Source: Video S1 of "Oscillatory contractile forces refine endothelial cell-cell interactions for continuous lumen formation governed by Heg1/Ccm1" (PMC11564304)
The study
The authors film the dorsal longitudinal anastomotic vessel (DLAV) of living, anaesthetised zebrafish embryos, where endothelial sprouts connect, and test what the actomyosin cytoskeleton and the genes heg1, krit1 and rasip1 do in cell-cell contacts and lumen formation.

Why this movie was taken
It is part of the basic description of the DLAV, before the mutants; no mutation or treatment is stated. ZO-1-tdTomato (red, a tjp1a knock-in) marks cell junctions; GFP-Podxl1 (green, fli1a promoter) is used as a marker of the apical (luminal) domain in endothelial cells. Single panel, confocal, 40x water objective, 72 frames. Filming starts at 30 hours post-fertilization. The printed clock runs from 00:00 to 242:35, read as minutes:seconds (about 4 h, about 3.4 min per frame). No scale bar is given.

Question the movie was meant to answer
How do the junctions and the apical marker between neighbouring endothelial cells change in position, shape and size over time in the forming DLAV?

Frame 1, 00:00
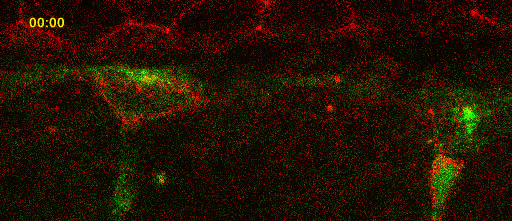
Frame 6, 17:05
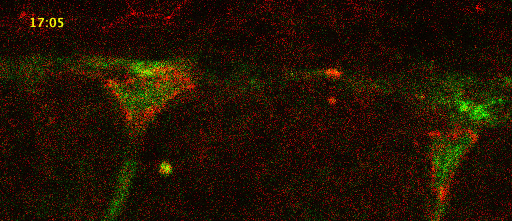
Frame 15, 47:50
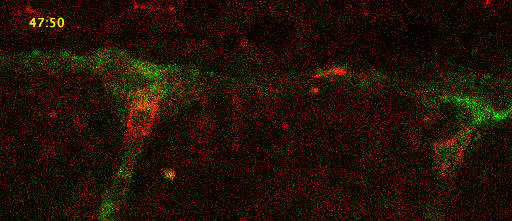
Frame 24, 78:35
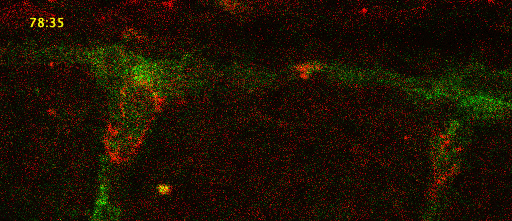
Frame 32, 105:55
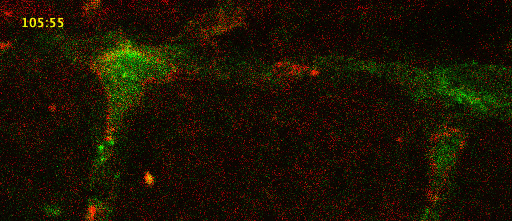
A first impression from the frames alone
The junction contracts while the endothelial Podxl1 footprint stays in place, and the contact later grows back into it. Seen: the ZO-1 triangle collapses to a compact ring by 27 min, but dim Podxl1 keeps a broad T or triangle at the branch point, extending outside the ring, through about 82 min. From about 95-116 min the ZO-1 border spreads back over much of that area. Inference: the contact line shrank within cells that did not withdraw, so junction area and cell spread are partly uncoupled. The notes describe shrinkage and regrowth but not this stationary envelope. It also means GFP-Podxl1 outside ZO-1 borders may report non-apical or intracellular membrane, so Podxl1 area alone is not lumen area. Alternative: projected overlap of cells at other depths.

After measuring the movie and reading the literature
One shrinking junction leaves its surface marker behind
In one of two shrinking cell-contact rings in a forming fish blood vessel, the ring lost about three quarters of its area while the surrounding region labelled by the surface marker Podxl1 shrank by only about a tenth; in the second ring the marker faded together with the ring.

First, the result against the general claim. The movie holds two tip-stalk rings large enough to measure. In the right one, pixels that the ring vacated lose about 60% of their Podxl1 as the junction leaves. That sprout also loses green overall, so the comparison is imperfect, but the finding is 1 of 2 rings. The deciding test, a membrane label in z-slices, cannot be run on these files.

In the left ring the reader's description is right. The junction ring falls from 143 to 37 square micrometres by 31 min and is back by 96 min, as the authors' own plot shows. The dim Podxl1 area shrinks by only about a tenth, and the share of Podxl1 inside the ring drops from 0.69 to 0.16, then returns to about 0.6. Vacated pixels keep about 80% of their green at the smallest ring size and recover while the ring is still small. Below the bright dorsal band they keep 60%, and the brightest part of the label halves. So a dim envelope stays; not all Podxl1 does. 'Stationary' is loose too: the vessel drifts, and the ring slides down the stalk and back before it fills the top again. A field or depth shift falls exactly at onset; it lasts one frame, while shrinkage and ZO-1 brightening continue for several.

Does the cell stay spread while its junction contracts? Podxl1 in a projection cannot show cell edges. Video S3 gives independent support: the ring loses 43% while the Myl9a-GFP outline loses 5%, or 15% in its lower triangle. That is one of four other movies inspected; the rest lack a comparable collapse or a cell outline. The cause, presumably actomyosin, is not imaged in this movie.

The idea is not new. The source states that early Podxl1 lies outside the expected apical areas, plots this contraction, shows oscillating ring size in another embryo (Fig. 4C') and draws constriction inside unchanged cells (Fig. 7A). A companion paper reports whole-compartment constriction and says wild-type Podxl1 stays within rings. What remains is a joint measurement for one ring, and a caution the source already implies: at this early stage Podxl1 area is not lumen area.

One lead survives weakly: Podxl1 density inside the ring falls during contraction in 2 of 2 rings, which could mean apical enrichment is lost and rebuilt. Depth change or general signal loss could do the same.

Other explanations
(1) Overlap in projection with cells at other depths. For: the bright dorsal band runs beyond the ring and barely changes (49 to 45), while the part below it drops 40%. Against: that lower part recovers while the ring is still small (frames 12-15). About 25%; it may explain the dorsal part alone. (2) Cell surface or label partly withdraws with the ring: fits the right ring (-60%) and the temporary drop on the left. About 10% for the left ring; it remains a serious reading for the right. (3) Focus or field shift: real but one frame long, with shrinkage continuing about 4 frames. About 3% as sole cause. (4) Bleed-through: rejected; by frames 12-13 the ring is bright red but no greener than its surroundings. Under 1%. (5) Mitotic rounding: no two daughters seen. About 1%.

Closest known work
Nearest: PMC11564304, the source (opened): same ring, shrinkage plotted, early Podxl1 outside rings stated, constriction inside unchanged cells drawn (Fig. 7A). Left as new: only the joint measurement for one ring, with a second ring that disagrees. PMC11550478 (passages opened): wild-type Podxl1 remains confined within rings but disperses outside in rasip1 mutants; constriction of the entire apical compartment; rings turned into patches in 1/15 wild-type cells. Differs: here Podxl1 lies outside one contracting, recovering wild-type ring. PMC8380458 (passages opened): EGFP-Podxl at lumens of rasip1 mutants, 48 hpf; intracellular lumens suggested. PMC6119192 (passages opened): lamellipodia extend past ZO-1 junctions; about 6 min oscillations. PMC12848307 and PMC6105311: seen only in the search listing, not opened.

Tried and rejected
Automatic ring segmentation merged ring and haze, so outlines were traced by hand and agree with the authors' trace. A footprint at one threshold only was not trusted: at 40 grey levels above background it halves. My earlier choice to leave out the right ring was wrong; measured, it goes against the claim. Bleed-through, saturation and pure focus loss rejected as sole causes. S3 masks before about frame 25 discarded as broken outlines. A green rise beside the left ring at frame 12 not used, since the ring pokes into that area.

